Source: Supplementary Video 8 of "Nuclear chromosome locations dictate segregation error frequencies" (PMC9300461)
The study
The authors ask whether individual human chromosomes differ in how often they mis-segregate in mitosis, and what might explain any differences. They use single-cell sequencing, FISH and live imaging.

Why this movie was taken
It follows specific chromosomes live, from the interphase nucleus through division. The cell is a human RPE1-hTERT cell (untransformed) expressing dCas9-3xGFP and H2B-mCherry, with guide RNAs against repeats on chromosome 1 (small foci) and chromosome 9 (large foci). It is treated with 62.5 nM Cpd-5, an inhibitor of the mitotic kinase MPS1, which acts in the spindle assembly checkpoint and in correcting attachment errors. Single panel; by the labels, green should be dCas9-GFP and magenta H2B-mCherry (all chromatin), though the caption does not state the colours. Per the methods, images were taken every 2.5 min; the printed clock runs from 0 to 60 min over 25 frames. Scale bar 5 µm.

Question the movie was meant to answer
Where in the nucleus do the labelled chromosomes lie before division, and how does each behave during mitosis?

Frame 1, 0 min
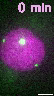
This RPE1 cell is still in interphase, probably G2 given that the movie is meant to run into division: H2B-mCherry fills a smooth, rounded nucleus about 15 µm across, with no condensed threads resolved. dCas9-GFP, guided to repeats, marks one locus on each targeted chromosome rather than the whole chromosome. The two small foci, presumably the chromosome 1 homologues, sit at the nuclear rim on nearly opposite sides. The single large focus, chromosome 9, lies well inside the outline. A diploid cell should carry two chromosome 9 copies, so the homologues may be clustered or overlapping, or one may be out of focus. An inward position in this view also cannot exclude contact with the top or bottom of the envelope.

Normally, once the envelope breaks down, spindle microtubules capture kinetochores and bring chromosomes to the metaphase plate. MPS1 helps release faulty attachments and sustains the checkpoint that delays anaphase until kinetochores are attached. With Cpd-5 partially or strongly inhibiting it, the cell may enter anaphase before late chromosomes align. The test is whether peripheral chromosomes, which may start farther from the plate or behind a spindle pole, are the ones left behind; this frame supplies only their starting positions.

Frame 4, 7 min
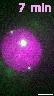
The nucleus is turning as a unit while its chromosomes keep their places relative to one another. Both chromosome 1 foci and the large chromosome 9 focus shift only slightly and not in concert until about 5 min, then swing together by roughly 25–30° around the nuclear centre by 7 min. A shared turn argues for whole-nucleus rotation rather than separate chromosome movements. Dynein and microtubules pulling on the envelope probably drive it, although rounding of the whole cell could also turn the nucleus.

The chromosome 1 loci stay near the rim at opposite sides, and chromosome 9 stays inward, so their radial positions survive the rotation. The chromosome 9 focus briefly lengthens and then becomes compact again, which could fit overlapping homologues but does not resolve two.

The nucleus has become rounder and slightly narrower, as late G2 or early prophase might produce. H2B-mCherry still has a smooth edge and shows no clear condensed threads, giving no sign of envelope breakdown or a spindle-driven phase yet.

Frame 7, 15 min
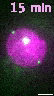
The nucleus is still intact but is being rocked and slightly deformed, probably by late-G2 or prophase forces on its envelope. The line joining the chromosome 1 loci holds its new angle until 10 min, then swings back by about 15° by 15 min, reversing roughly half of the earlier turn. A back-and-forth movement fits competing pulls on the envelope, or a nucleus turning freely in a rounding cell, better than steady rotation in one direction.

A shallow dent appears at 10 min on the flank nearest chromosome 9, almost disappears at 12 min and returns as a small notch at 15 min; it is never deeper than about 0.3 µm. Centrosomes are known to indent the envelope before it breaks down (reviewed in PMC10791920), but they are not labelled here, and a simple fold is also possible.

The chromosome 1 loci stay 13–14 µm apart at opposite rims, and chromosome 9 moves broadly with them but stays inward, so their layout is largely preserved as mitosis nears. The nucleus has shrunk slightly in outline, and H2B-mCherry is brighter beside the notch. That could be early compaction or thicker, folded chromatin, since no threads are resolved. The chromosome 9 focus looks somewhat broader, but its homologues remain unresolved.

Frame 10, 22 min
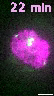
The cell is probably passing from prophase through envelope breakdown. Until 20 min the nucleus keeps a fairly smooth edge, and the dent beside chromosome 9 relaxes into a shallow flat. By 22 min the outline is lobed, the dent has returned deeper, the opposite flank is flattened and H2B-mCherry is brighter and patchy. Condensing chromosomes released from a smooth envelope would look like this, with microtubules perhaps pressing on both flanks. A folded but intact envelope remains possible, since neither lamina nor tubulin is labelled.

The chromosome 9 signal extends toward the dent by 17–20 min, then becomes an irregular, two-lobed patch about 3 µm long. This supports two adjacent homologues beginning to separate, although a stretched or condensing repeat array could look similar.

The chromosome 1 loci remain about 13 µm apart at opposite ends of the chromatin. At 22 min one keeps its brightness, while the other has a lower, more spread peak, perhaps from movement or focus. Neither has moved inward, so any breakdown is too recent to have visibly displaced them.

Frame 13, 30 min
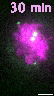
The cell has probably entered prometaphase, with spindle microtubules now moving chromosomes individually. The smooth nuclear outline is gone: by 27 min H2B-mCherry is a ragged mass with separate lobes, and by 30 min much of it lies in a dense, oblique band, perhaps an early plate. Envelope breakdown is therefore much more likely than folding.

The chromosome 9 signal resolves into two foci about 3 µm apart by 25 min, supporting two homologues that started side by side. One reaches the edge of the chromatin, then the pair closes to under 2 µm within the dense band by 30 min, as congression would produce.

The chromosome 1 loci do not join them. They turn with the mass but end about 14.5 µm apart, one clear of the main chromatin and the other beside a detached-looking lobe. These chromosomes may be unaligned, but a marked locus on an outstretched arm could lie far from its kinetochore. The spindle poles are unlabelled, so whether they sit near a pole or at the plate's rim is unknown.

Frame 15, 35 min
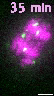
The cell has entered anaphase between 32 and 35 min, only about 10–13 min after probable envelope breakdown. At 32 min H2B-mCherry forms a dense plate, but dimmer chromatin still flanks it, including the lobe carrying one chromosome 1 locus. By 35 min two masses lie about 7 µm apart, with chromatin still spanning the gap as trailing arms would, and that lobe and its focus remain outside one mass, apparently toward its pole. Anaphase with an unaligned chromosome is what a weakened checkpoint under Cpd-5 would allow; in another cell line, 30 nM Cpd-5 shortened envelope breakdown to anaphase from 37 to 23 min (PMC6008333). Both sisters of this chromosome could end up on the same side.

Chromosome 9's two foci sit within the plate, then four large foci appear, as expected if the sisters of both homologues separate. Two are in one mass and one in the other; the fourth sits at the edge of the gap and may be lagging, so alignment may not have guaranteed clean segregation.

The other chromosome 1 locus was at the plate's end at 32 min. A small focus near the gap may be one of its sisters, but its identity and partner are uncertain.

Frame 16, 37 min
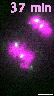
The cell is moving through anaphase, drawing its two chromosome sets apart: the H2B-mCherry masses go from about 7 to 11 µm between centres, and each becomes narrower and denser. Spindle elongation and shortening kinetochore fibres probably both contribute, but without labelled poles they cannot be separated. The chromatin that spanned the gap has been withdrawn, and no bridge or lagging chromosome remains visible there.

Chromosome 9 now appears evenly shared, with two large foci in each mass. The fourth focus, which I suggested might be lagging, has joined its mass, so any delay was brief and did not cause mis-segregation.

The lobe carrying the chromosome 1 locus now abuts the poleward side of one mass, mainly because that mass caught up with it, but it remains a narrower, dimmer body that may only be touching or overlapping. Its focus stays beside it, and no matching focus is clear in the opposite mass. Both sisters may therefore be entering one daughter, although two are not resolved. A faint spot at the opposite mass's tip could be a sister of the other chromosome 1.

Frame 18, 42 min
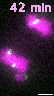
The cell is in late anaphase or early telophase. Its two chromosome sets move from about 11 µm apart to 12 µm by 40 min, then to roughly 14.5 µm by 42 min, probably through spindle elongation or the daughters moving apart. The edges of the H2B-mCherry masses are softer, which may be the start of decondensation.

The lobe carrying one chromosome 1 locus narrows to a neck where it meets its mass at 40 min, and by 42 min is a dimmer, nearly separate body on the poleward side, its focus still beside it. Unaligned chromatin can either join the main nucleus or form a micronucleus (PMC9101661); neither is established yet.

Chromosome 9 remains two and two. A small focus resolves at the trailing edge of the lobe-bearing mass from 40 min, and the opposite mass's tip spot persists to 42 min. These could be sisters of the other chromosome 1, properly split. At 40 min the lobe's focus is roughly one and a half to two times as bright as either small focus, as unseparated sisters would be. Brightness also depends on focus, so this supports, but does not prove, that the lobe holds both sisters and gives this daughter extra chromosome 1.

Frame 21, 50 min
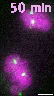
Both daughters are in telophase, re-forming nuclei while they move apart. Their H2B-mCherry masses broaden, soften and dim, with the largest change after 45 min, as decondensing chromatin inside new envelopes would look. Their centres separate from about 14 to nearly 18 µm, probably as the daughters respread after division; no membrane marker shows cytokinesis.

The lobe carrying the chromosome 1 locus travels with its daughter and stays dimmer, but the gap seen at 42 min narrows until the lobe abuts the turning, expanding nucleus. It may be joining as a nuclear bud or only overlapping in projection, so a separate micronucleus is less certain than it looked. Its focus remains at the outer edge, far from the other loci.

Chromosome 9 still appears two and two, although one focus in the opposite daughter lies partly under the clock. A faint small focus there at 47–50 min may be a chromosome 1 sister. In the lobe-bearing daughter a faint spot about 1.5 µm from one chromosome 9 focus at 47 min may be the other sister, but it is not resolved at 45 or 50 min, so the chromosome 1 count remains unproven.

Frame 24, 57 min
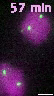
Both daughters are probably entering early G1, with nuclei rounding up as chromatin decondenses: H2B-mCherry becomes dimmer and more even, and the lobe-free daughter fills out from a lopsided mass to a rounded nucleus about 10 µm across. The nuclei keep drifting apart as the cells probably respread.

In the lobe-free daughter, both chromosome 9 foci are now clear of the clock, confirming two copies there. They and the faint small focus turn together by roughly 45–55°, mostly by 55 min, which supports that focus being a real locus carried by this nucleus, probably one chromosome 1 copy, now at its rim.

The other daughter also keeps two chromosome 9 foci, now broader or doubled, as loosening repeat arrays might look. A very faint spot about 1.9 µm from one of them at 57 min may be a chromosome 1 copy. Its lobe and the lobe's chromosome 1 locus leave the field, the focus by 52 min, so whether they formed a micronucleus or joined the nucleus cannot be settled. Nor does the movie prove a two-to-one gain.

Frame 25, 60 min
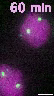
Both daughters look settled in early G1, and their nuclei do not separate further in this last step: they shift about 1.1 and 0.6 µm in nearly the same direction, so cell movement or drift of the field could explain it. One interval cannot show that the drift apart has ended. The chromosome 9 foci keep their spacing in each nucleus, two and two.

In the lobe-free daughter, the faint chromosome 1 candidate stays at the nuclear rim and moves with its nucleus. The other daughter's faint spot is seen again, still about 1.9 µm from the same chromosome 9 focus as the nucleus shifts. This is probably a real locus, perhaps the second sister of the chromosome 1 that reached the plate.

Chromosome 9, starting inward, segregated evenly. One peripheral chromosome 1 never visibly aligned and went to one side, suggesting a gain there. One cell cannot show that peripheral position caused this, and the lobe's fate remains out of view.

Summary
In mitosis, spindle microtubules align chromosomes before anaphase, and MPS1 helps correct faulty attachments and hold anaphase until all are attached. Here Cpd-5 weakens MPS1.

From 0 to 20 min the intact nucleus turned one way, then partly back, and dented slightly, while its chromosome 1 loci stayed at opposite rims and chromosome 9 stayed inward. H2B-mCherry became lobed at 22 min and ragged by 27 min, so the envelope probably broke down around 22–25 min. Chromosome 9 resolved into two foci by 25 min, and both were in the plate by 32 min. Anaphase followed by 35 min, although dimmer chromatin, including a lobe beside one chromosome 1 locus, remained off the plate. That is consistent with a weakened checkpoint. In the paper's companion movies, with a different reporter, breakdown to anaphase takes about 40 min in an untreated (DMSO) RPE1 cell and about 9 min in a Cpd-5 cell, so the roughly 10 min here resembles the treated one.

The chromosome 9 sisters separated two and two, clearly by 37 min. The lobe travelled with one daughter and lay against its nucleus at 50 min. Both daughters rebuilt rounded nuclei by 57–60 min, but the lobe had left the view.

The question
The movie answers this partly. Before division, chromosome 1's two loci lie at the nuclear rim and chromosome 9's signal lies inward (0–20 min), in one plane of view and at one marked locus per chromosome. Chromosome 9 aligned and segregated evenly (32–37 min, confirmed at 57–60 min). One chromosome 1 locus stayed outside the plate and went to one daughter with the lobe (32–50 min). Its sisters were never resolved as two, but its focus is about twice as bright as the small foci assigned to the split homologue, so both probably went together. The other chromosome 1 probably split, judging from faint foci on both sides at 40–42 min and again at 57–60 min. The pattern fits peripheral chromosomes being at greater risk, but one cell cannot show cause, and the two peripheral homologues apparently behaved differently.

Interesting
1. The chromosome 9 homologues probably lay together before mitosis (one focus at 0 min, two by 25 min) but sit about 5.5–6.2 µm apart in the daughters at 60 min, one near the rim. Mitosis may reset homologue proximity and radial position. I am moderately sure of the separation; depth could mislead. Three-dimensional tracking through the next G2 would test whether they meet again.

2. The unaligned lobe is about 3 µm across, and its chromosome 1 focus sits at its edge (35–50 min). It may contain several chromosomes that failed together, or one bent chromosome 1. I am unsure. Chromosome painting or single-cell sequencing of the daughters, with centrosome and kinetochore labels, would tell.

3. Before breakdown the nucleus rocks and dents slightly on the flank near chromosome 9 (5–20 min), and at 22 min that flank and the opposite one are both pressed in. Those flanks lie on the nucleus's short axis, within about 20° of the line along which the chromosomes separate at 35–37 min. In RPE1 cells, dynein on the envelope places centrosomes on the shortest nuclear axis in prophase (PMC10791920), so the centrosomes may already sit there, with the chromosome 1 loci roughly midway between them. I am fairly sure of the movement but not of its cause. Tubulin and lamin labels, with dynein inhibition, would test it.

